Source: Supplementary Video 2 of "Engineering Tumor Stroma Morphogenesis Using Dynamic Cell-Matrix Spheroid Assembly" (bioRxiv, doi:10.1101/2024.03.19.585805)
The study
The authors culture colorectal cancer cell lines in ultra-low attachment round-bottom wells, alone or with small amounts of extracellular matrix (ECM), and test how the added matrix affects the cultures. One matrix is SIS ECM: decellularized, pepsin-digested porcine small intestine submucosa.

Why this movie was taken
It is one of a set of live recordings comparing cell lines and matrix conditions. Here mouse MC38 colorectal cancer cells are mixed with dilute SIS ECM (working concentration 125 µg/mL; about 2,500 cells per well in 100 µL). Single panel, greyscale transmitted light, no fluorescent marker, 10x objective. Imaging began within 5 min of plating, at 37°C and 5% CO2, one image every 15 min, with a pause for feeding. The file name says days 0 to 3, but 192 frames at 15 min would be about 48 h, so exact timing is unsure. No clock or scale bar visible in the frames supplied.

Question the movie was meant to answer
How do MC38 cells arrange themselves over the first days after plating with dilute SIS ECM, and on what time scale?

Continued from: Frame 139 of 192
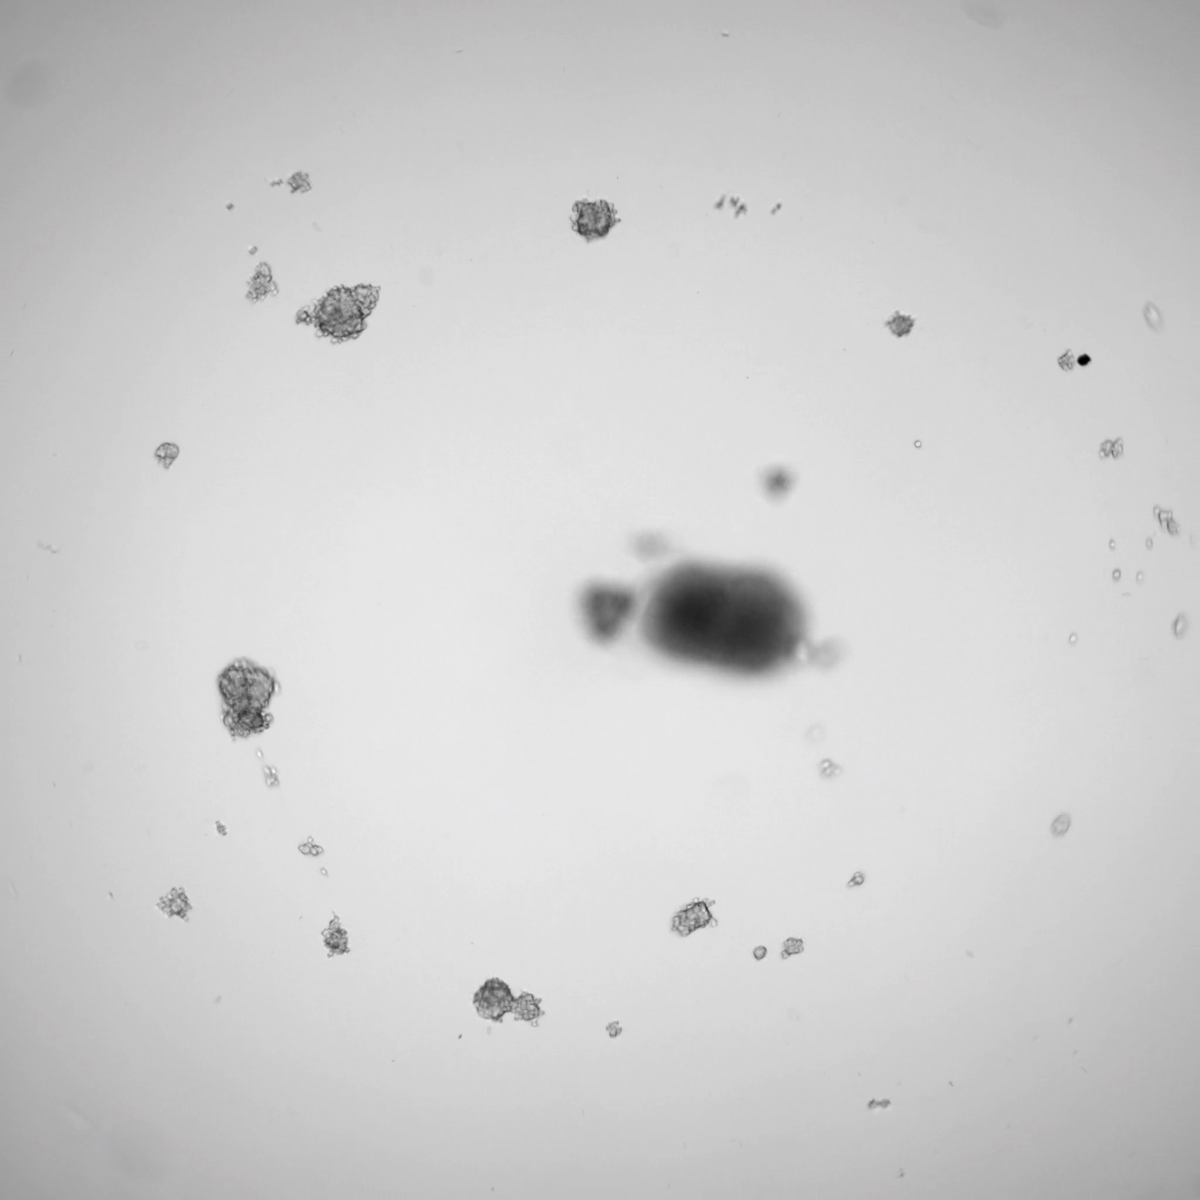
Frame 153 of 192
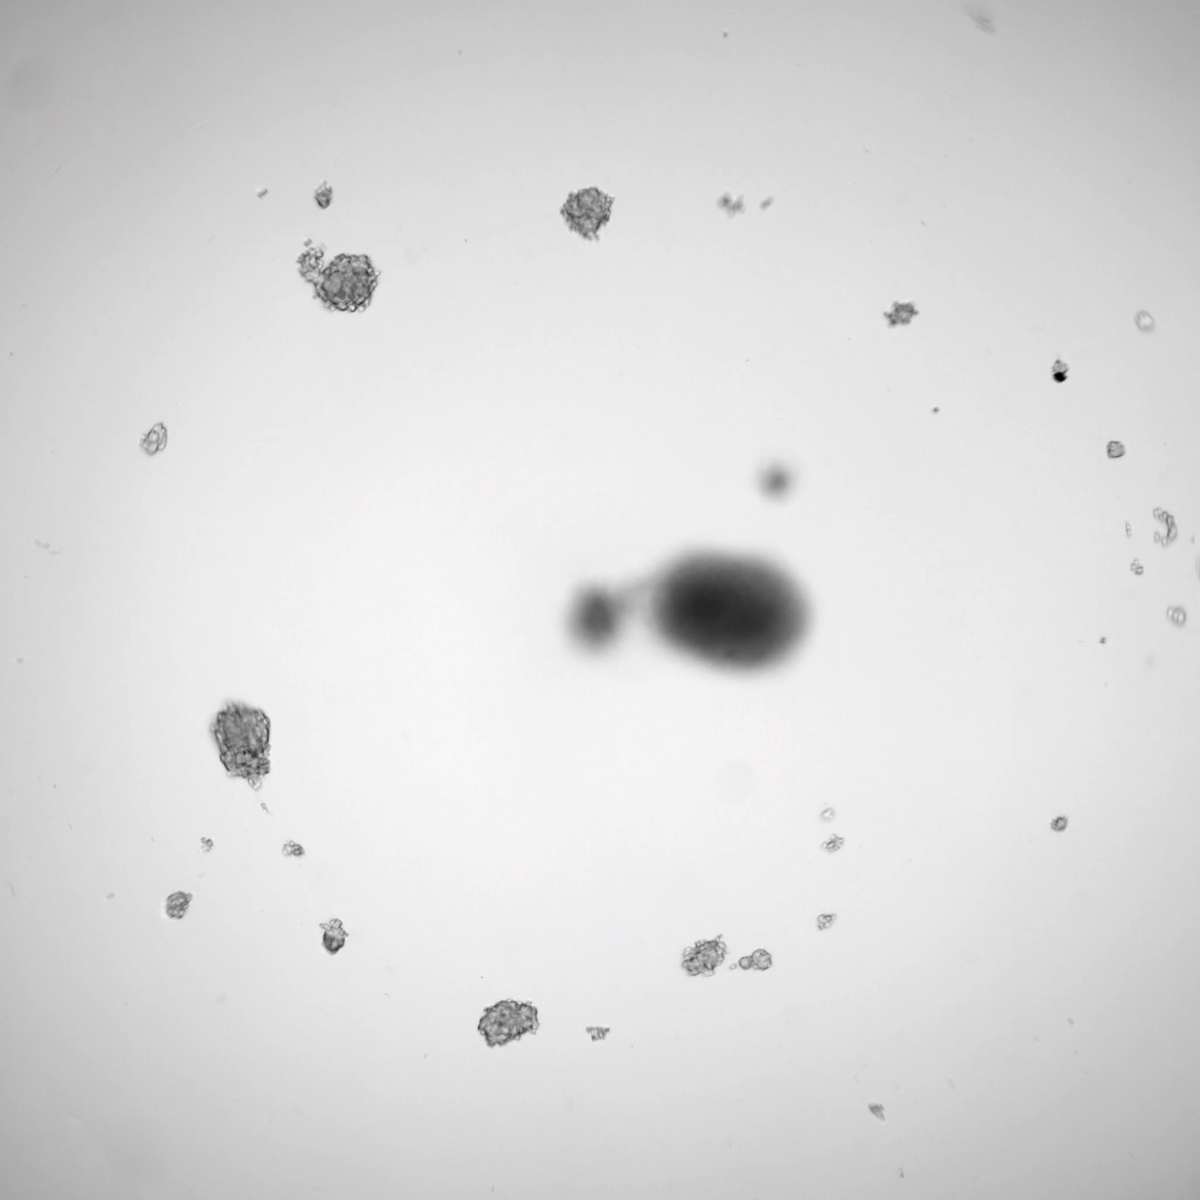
The main MC38 body has merged its two halves into one ovoid, its two dark cores now reading as a single mass and its notches nearly gone. Over nominally 3.5 h it shortened only slightly and broadened a little, as slow neighbour exchange under cortical tension would produce. The clumps on its far flank disappeared within about the first hour, probably absorbed, though defocus could hide them.

The grainy clump's approach was temporary: its gap reopened, closed partly and widened again while it rounded up. A small clump from the main body's flank moved in beside it and has now stretched into an apparent bridge. Cells can therefore become a tether themselves, weakening the need for unseen matrix here.

The satellites fuse faster, probably because less tissue must rearrange. One absorbed its side clumps, rounded and then touched a neighbour; a joined pair became one ovoid. The two-lobed satellite filled its neck while moving toward the cells trailing from it, consistent with local traction, though drift remains possible.

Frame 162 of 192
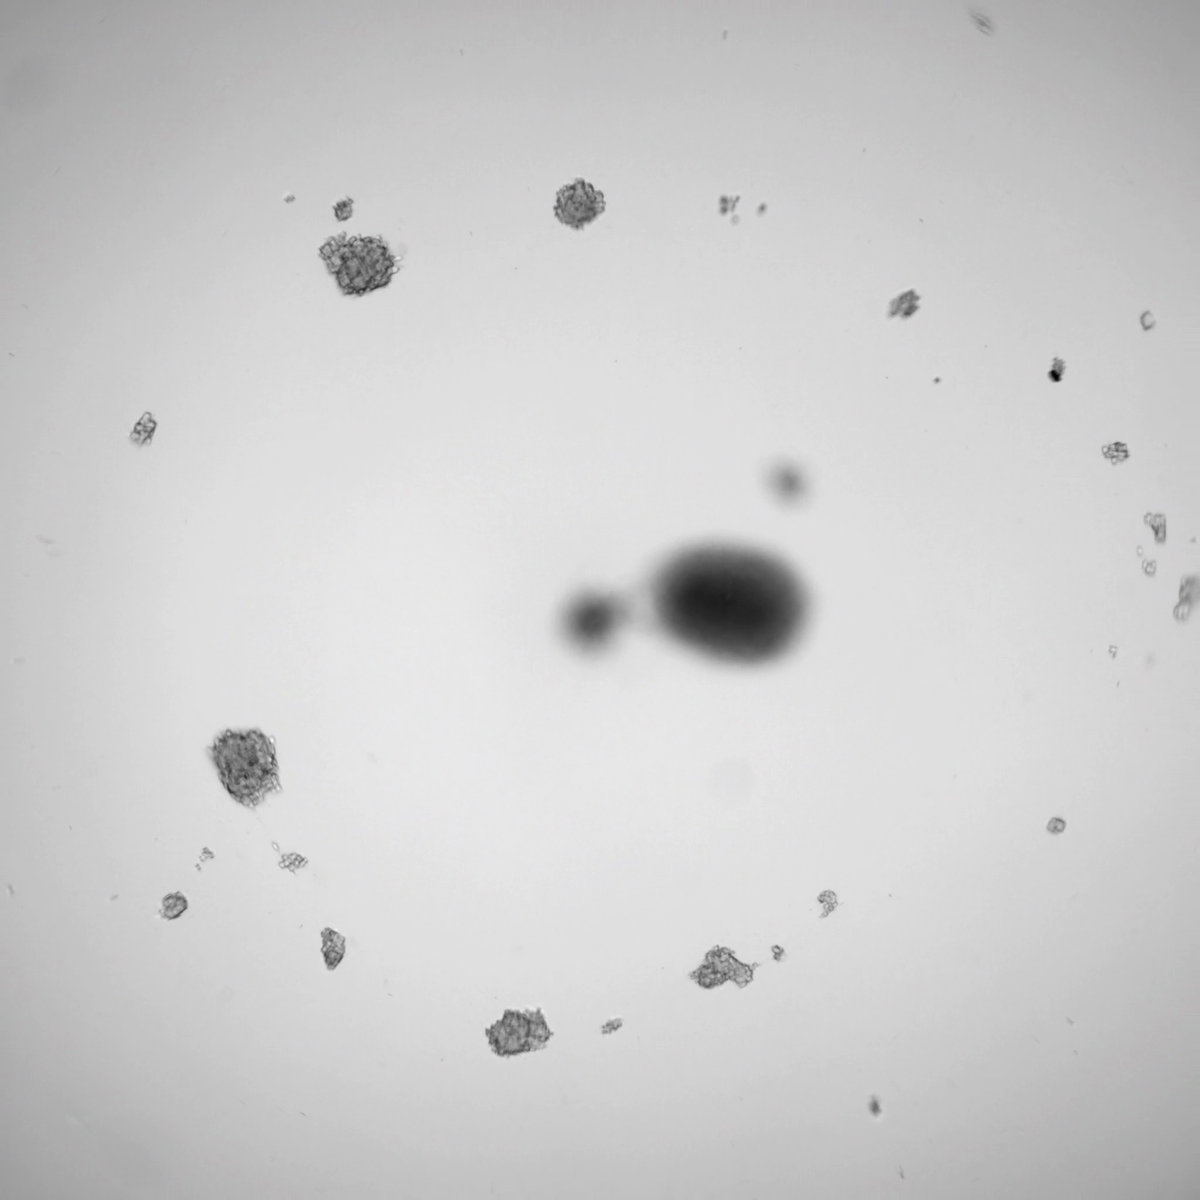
The MC38 satellites are still pulling together, while the main body has nearly reached its resting form. Over nominally two hours the ovoid barely changed. Its apparent cell bridge shrank to a stub on the grainy clump, leaving only a faint haze toward the body. The bridge therefore did not draw them together, and my "tether" reading was probably too strong, though defocus could hide a thin link.

One satellite absorbed its side clump, filling the notch as both it and the small clump above approached each other. The former two-lobed satellite evened its outline and took in its trailing cells. Ahead of it, one spindle-shaped cell moved away toward the next clump, with a faint straight line running back to the satellite for much of the interval. Because the line follows the elongated cell, a thin cell process is the likelier reading, though a collagen strand is possible.

Beneath the main body, a satellite merged with its neighbour while a file of clumps closed toward it, moving around the well's slope by several cell diameters, with two joining on the way. Such ordered, sideways and outward movement favours traction over sliding, although flow remains possible.

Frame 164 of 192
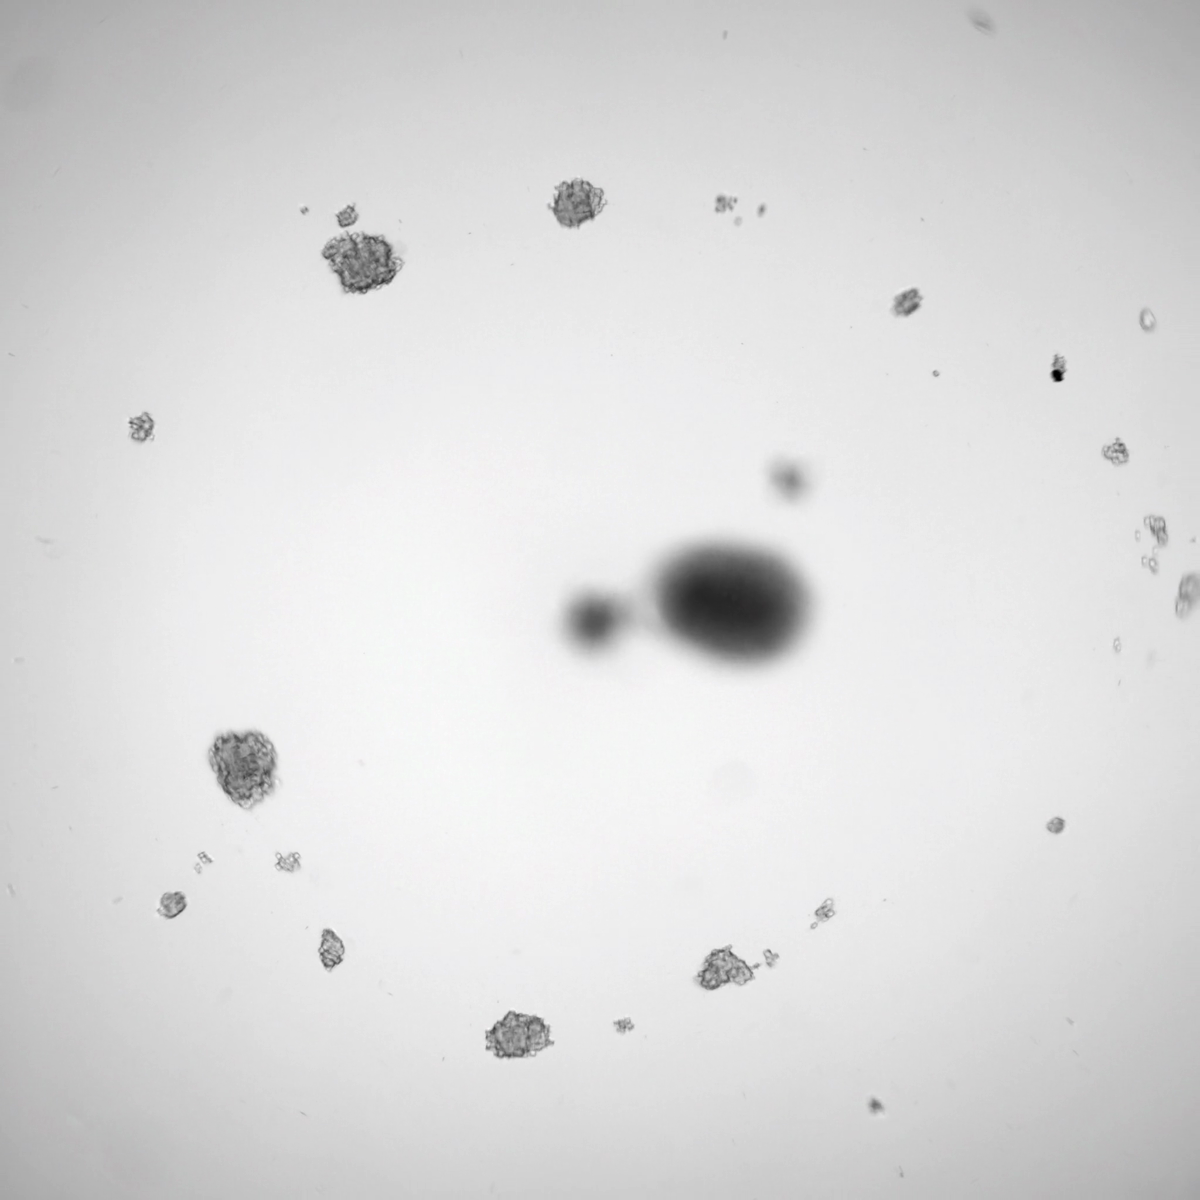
The MC38 satellites are drawing their nearest neighbours closer, while the main body holds its shape, as expected of a nearly relaxed tissue. Over nominally 30 min the small clump above one satellite moved to within a sliver of it, and a single cell behind that clump followed in the same direction. Beneath the main body, the file closed further: its two small clumps shifted toward the notched satellite, which itself moved slightly their way, and the farther clump stretched along the line. Movement from both sides, with stretching, favours mutual traction, though flow remains possible.

A small clump between two lower satellites moved away from the nearer one toward the notched one, so proximity does not set the direction of travel.

The spindle-shaped cell has joined the clump it was approaching, which is now compact, and its faint line to the satellite has all but vanished. A cell process that let go and retracted explains both changes, though a small focus change could also hide a strand.

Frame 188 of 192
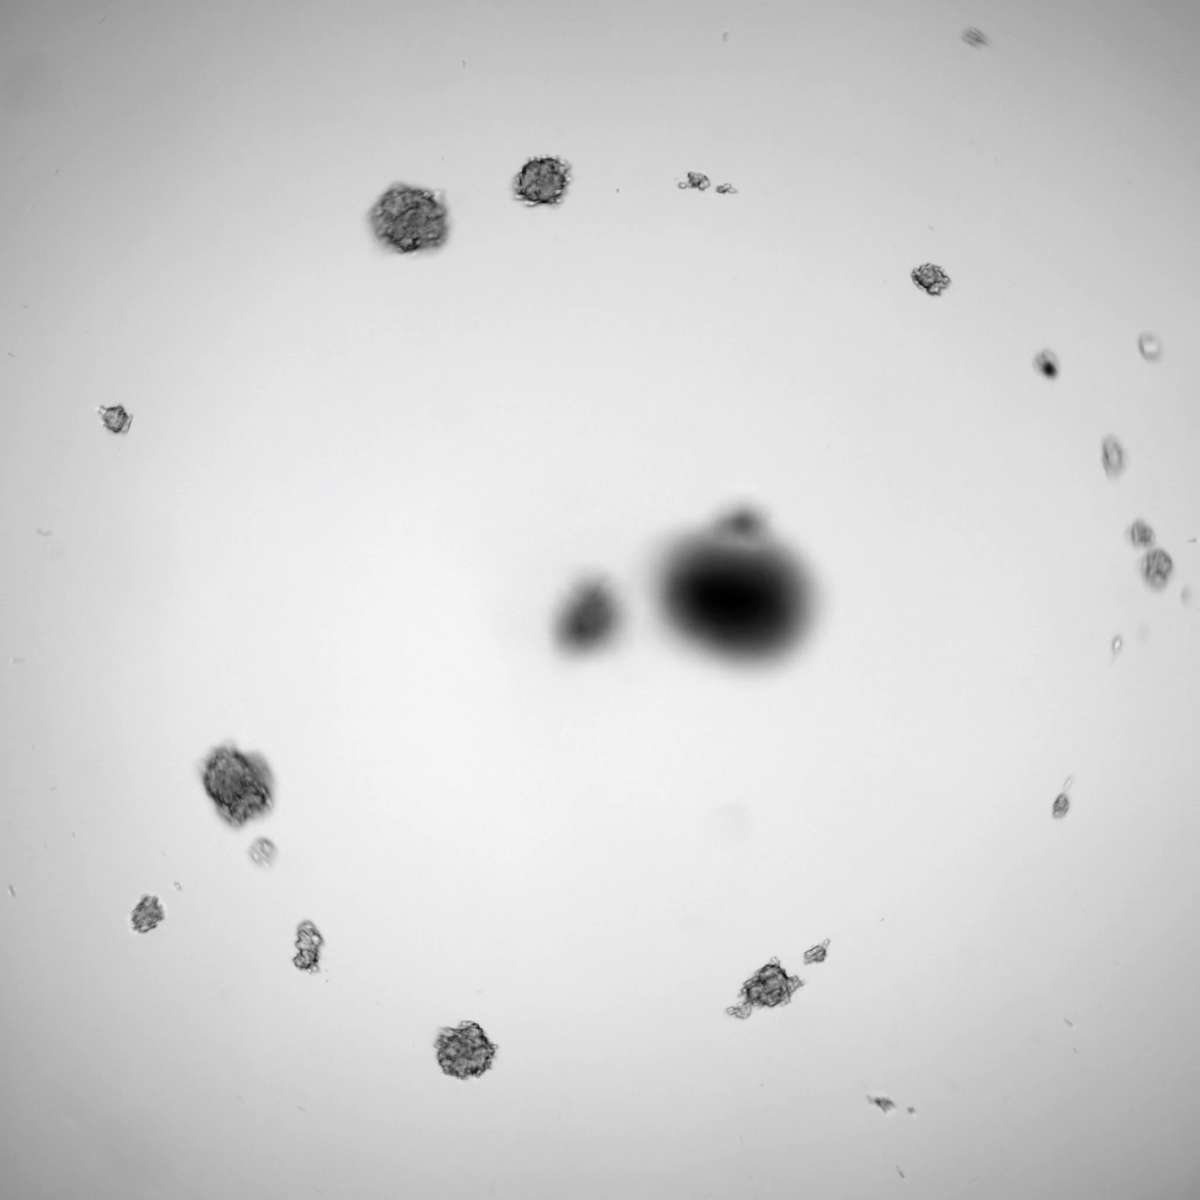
The MC38 cells are still merging locally, while the main body keeps nearly its full shape over nominally six hours, as expected of a relaxed tissue; its darker look partly follows dimmer illumination. A small clump beside it moved in, backed off slightly, then joined or overlapped its edge within the last two hours. The grainy clump started nearer yet stays separate, reshaping its stub into an elongated body, so proximity alone does not decide capture.

One satellite took in its small clump within about an hour and rounded within three, then it and its neighbour converged along the well's slope. Another smoothed without a partner. The notched satellite absorbed its adjacent cells and was joined by the clump that had left a nearer satellite, which supports directed traction.

Satellites on three sides also shifted outward together, however, while some on the fourth moved inward. That shared motion suggests slow flow or a broader connected matrix, so my earlier reading of outward movement as purely local pulling was too narrow.

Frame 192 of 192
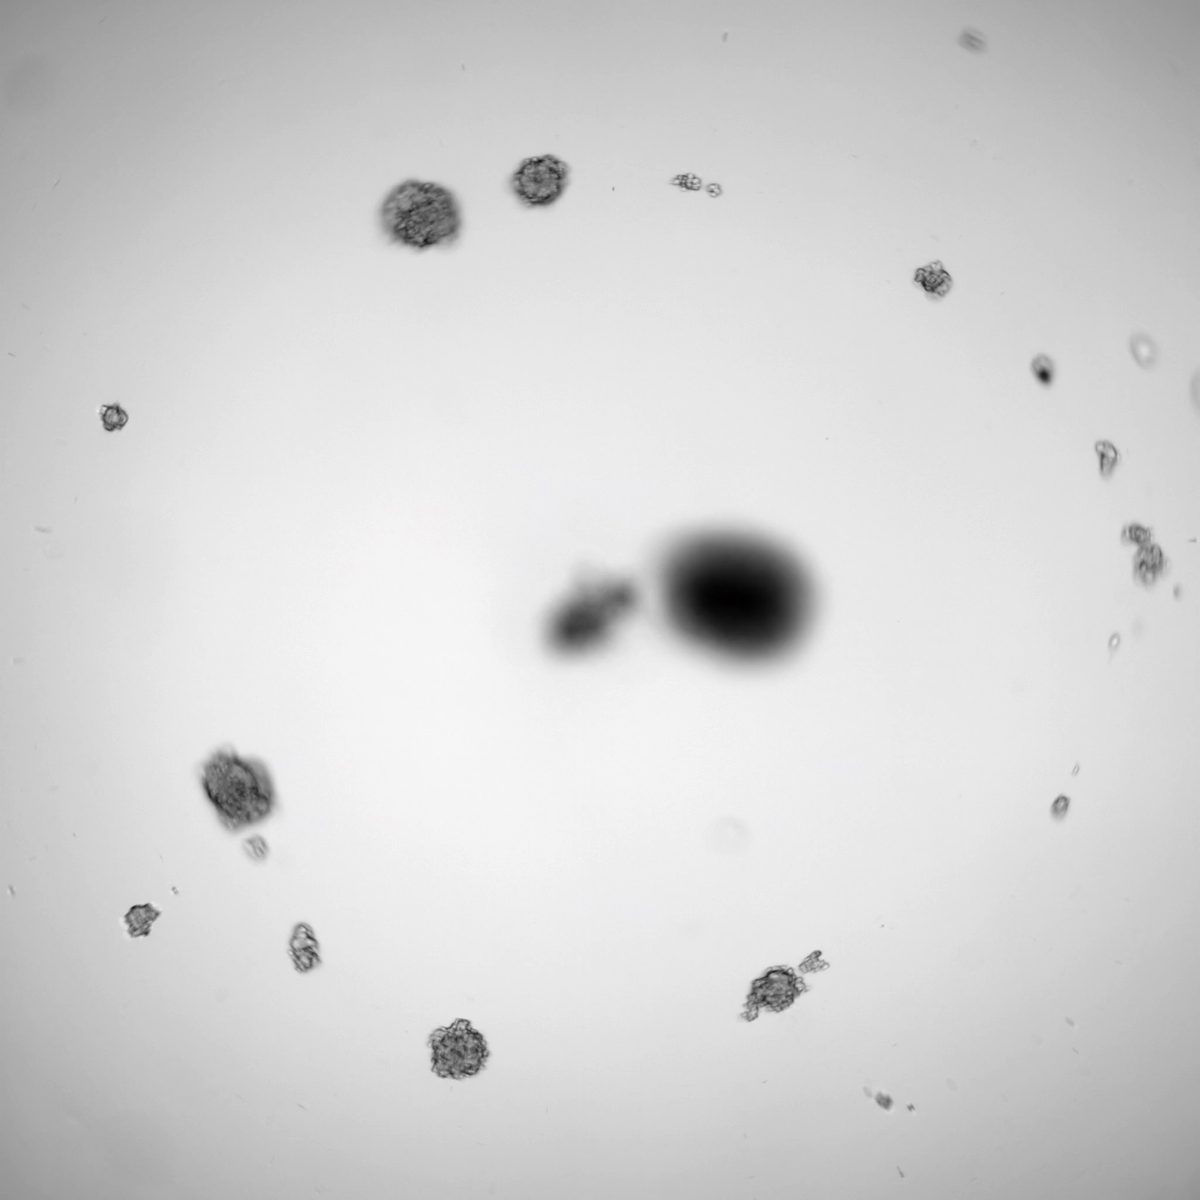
The MC38 cells are still trading small partners around a settled main body. The small clump on its edge was gone within one nominal 15 min interval, as a similar clump appeared between the body and the grainy clump, then joined the latter over the next half hour. This is probably the same clump, rolling or being pulled round the body, so "joined" was too strong: it was weakly held or merely overlapping. The resulting two-lobed body stops short of the main one.

Two upper satellites drew closer, mainly as the larger moved, and the notched satellite drew its small neighbour almost into contact. Some satellites shifted inward, another outward, so a single flow cannot explain everything.

By nominally 48 h, one compact ovoid dominates, surrounded by satellites. Gathering took minutes, local clustering about an hour, and the last major fusion began around 27.5 h, followed by slow rounding. In the study's matrix-free MC38 well, the slopes emptied within the first hour and one central aggregate formed without comparable satellites. Compaction and rounding therefore do not need SIS ECM, whereas the several bodies and lasting satellites go with it, in one well of each.

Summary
MC38 cells, denied a surface to grip, gathered by gravity and then apparently pulled together by adhesion and contraction. Nominal times assume 15 min per frame and may be wrong. Within 15 min, round cells slid or rolled into a loose raft. By 45 min it opened into clumps and chains, too early for settling alone. By about 7 h, compact multilayered aggregates were fusing, and by 12 h an ovoid stood apart from smaller bodies that were still pairing. Two of the three main bodies fused between about 19 and 22 h. The last two touched at about 27.5 h. Their neck broadened quickly, then the body rounded slowly, becoming one ovoid by 38 h with little change to 48 h. This resembles a cohesive tissue relaxing under surface tension, probably through cadherins (MC38 cells make E-cadherin, PMC7408449) and cortical actomyosin. Peripheral clumps repeated the sequence as satellites that mostly stayed separate. No matrix was clearly visible, so its traction remains inferred.

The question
MC38 cells with dilute SIS ECM form one dominant compact aggregate through stepwise fusion, surrounded by smaller satellites, rather than a single complete spheroid. Frames 1–4 show gathering and first clustering within an hour; frame 28, compact aggregates; frame 50, an ovoid and smaller bodies; frames 78–130, the two major fusions; and frames 153–192, the late ovoid and persistent satellites. The order is secure, but the hours are nominal because the feeding pause and file name leave elapsed time uncertain. Defocus of the main body from about frame 105 hides its surface. The study's matrix-free MC38 movie gives a comparison. There the slopes emptied by frame 4, the raft opened into a mesh later, around frame 8, and largely held together, and it drew into one central aggregate that was nearly round by the end, without comparable satellites. Compaction thus comes from the cells themselves; early fragmentation and cells persisting on the slopes go with SIS ECM. This compares one well of each, so variation between wells is not excluded.

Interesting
First, several satellites moved outward against the well's slope between frames 109 and 192, leaving a cleared zone around the main body. Meanwhile a dark particle, fixed until about frame 110, moved inward by several cell diameters with a cell clump beside it. CT26 cells with SIS ECM also formed an outward-moving ring around a cleared centre, while matrix-free MC38 cells did not. Traction on matrix held at the wall is therefore plausible, but fluid flow is not excluded; inert beads and blebbistatin would test it.

Second, the grainy clump stayed beside the main body for over 30 h without lasting integration. It was briefly stalked to it, let go around frame 112, then repeatedly approached. Its cells may adhere differently or be damaged. Confidence in exclusion is moderate because focus changed; viability dyes, E-cadherin staining and z-stacks would help.

Third, cells lined up in straight files that shortened (frames 72–109), and faint lines appeared along two such alignments (frames 112–113 and 153–162). One line trailed a spindle-shaped cell, favouring thin cell processes there; collagen strands remain possible. Labelled SIS, second-harmonic imaging and collagenase could distinguish these.

